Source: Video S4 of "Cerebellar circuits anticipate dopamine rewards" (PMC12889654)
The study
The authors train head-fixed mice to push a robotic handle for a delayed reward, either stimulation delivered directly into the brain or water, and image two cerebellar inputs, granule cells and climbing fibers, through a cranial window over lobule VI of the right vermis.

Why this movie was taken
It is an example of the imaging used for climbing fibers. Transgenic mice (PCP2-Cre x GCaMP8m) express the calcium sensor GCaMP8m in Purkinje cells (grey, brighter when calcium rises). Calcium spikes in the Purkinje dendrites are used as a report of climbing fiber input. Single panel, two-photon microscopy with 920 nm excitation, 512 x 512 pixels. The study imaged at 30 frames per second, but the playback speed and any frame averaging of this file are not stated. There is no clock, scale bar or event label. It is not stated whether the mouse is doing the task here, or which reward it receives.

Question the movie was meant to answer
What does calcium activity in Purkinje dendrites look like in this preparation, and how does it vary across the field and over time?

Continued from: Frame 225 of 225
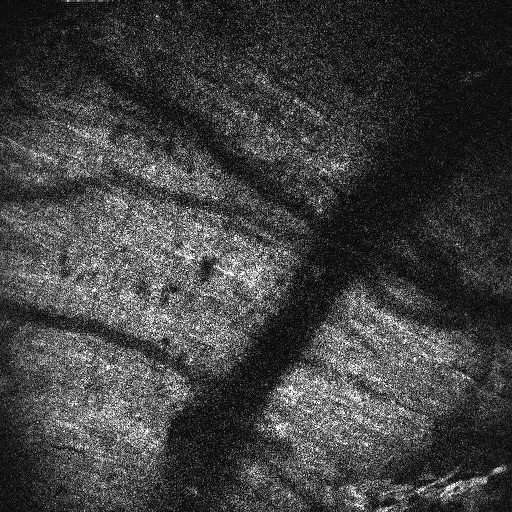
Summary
Purkinje dendrites in lobule VI form parallel, nearly edge-on strips, and GCaMP8m in them reports calcium entry, taken here as climbing fiber input from the inferior olive. From other work, one climbing fiber normally drives each cell, and electrical coupling in the olive can synchronise neighbours. Times are frame numbers, since the playback rate is unknown.

The dendrites repeatedly raised calcium in shared volleys. The widest, at frames 77, 96, 135, 164 and 185, each raised about three quarters of the visible tissue by more than a quarter; those at 14–15, 41 and 139 were nearly as wide, with many partial ones between. Rises usually took one or two frames, and on average a third of the rise in the main sheet was left one frame after the peak. This fits calcium entry ending, followed by buffering, extrusion and sensor unbinding. Between volleys, activity narrowed to scattered strips or a local bundle (27, 175, 213). A long plateau in the main sheet (218–221) ended the movie, and by frame 225 the field was quiet.

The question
The movie answers the question partly. Calcium activity appears as brief brightening of parallel strips, ranging from narrow strips and local bundles to volleys across most of the field. Three groups stand out. The main sheet and the trees above the upper side vessel far from the trunk rise together (r = 0.92). The strips beyond the trunk and the dendrites across the uppermost side vessel rise together (r = 0.94) although the main sheet lies between them. The band beside the largest hole gains little in most broad volleys and flares alone at times. All three overlap in the broad volleys, graded and sometimes a frame apart, as at 14–15.

Single-cell events, true rates and kinetics remain unclear because of noise, vessel shadows and unknown timing. The tissue does not move sideways, and focal drift changes a few thin lines and dots but not the level of the quiet sheet. No link to movement or reward can be made.

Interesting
The far strips and the trees across the uppermost vessel alternate with the main sheet at times (102–116, 204–209). The division does not follow the trunk, and the strips that line up across the trunk need not fire together. Separate, loosely linked olivary groups may supply them. I am fairly sure of the groups, unsure of the cause. In Crus II, climbing fiber responses change at zebrin (aldolase C) boundaries (PMC6844646); zebrin labelling here, and reduced olivary gap-junction coupling, would test both.

The band beside the largest hole flared at 175, gained little at 185 and brightened a frame later. It also gained little at 77, 96 and 164, so a separate olivary group is likelier than a refractory delay. Per-dendrite spike timing at full frame rate would decide.

Thin lines beyond the trunk and elsewhere build up slowly (66–76, 120–134, 155–163, 175–184, 199–207) while small fixed dots dim, and both reverse at the volleys of 77, 135, 164, 185 and 208. I think the focal plane drifts and is reset by a small movement that accompanies these volleys, with moderate confidence. The dimming after each volley is not focal, since the dots stay sharp. Synchronised body tracking and a z-stack with a calcium-insensitive label would test this.

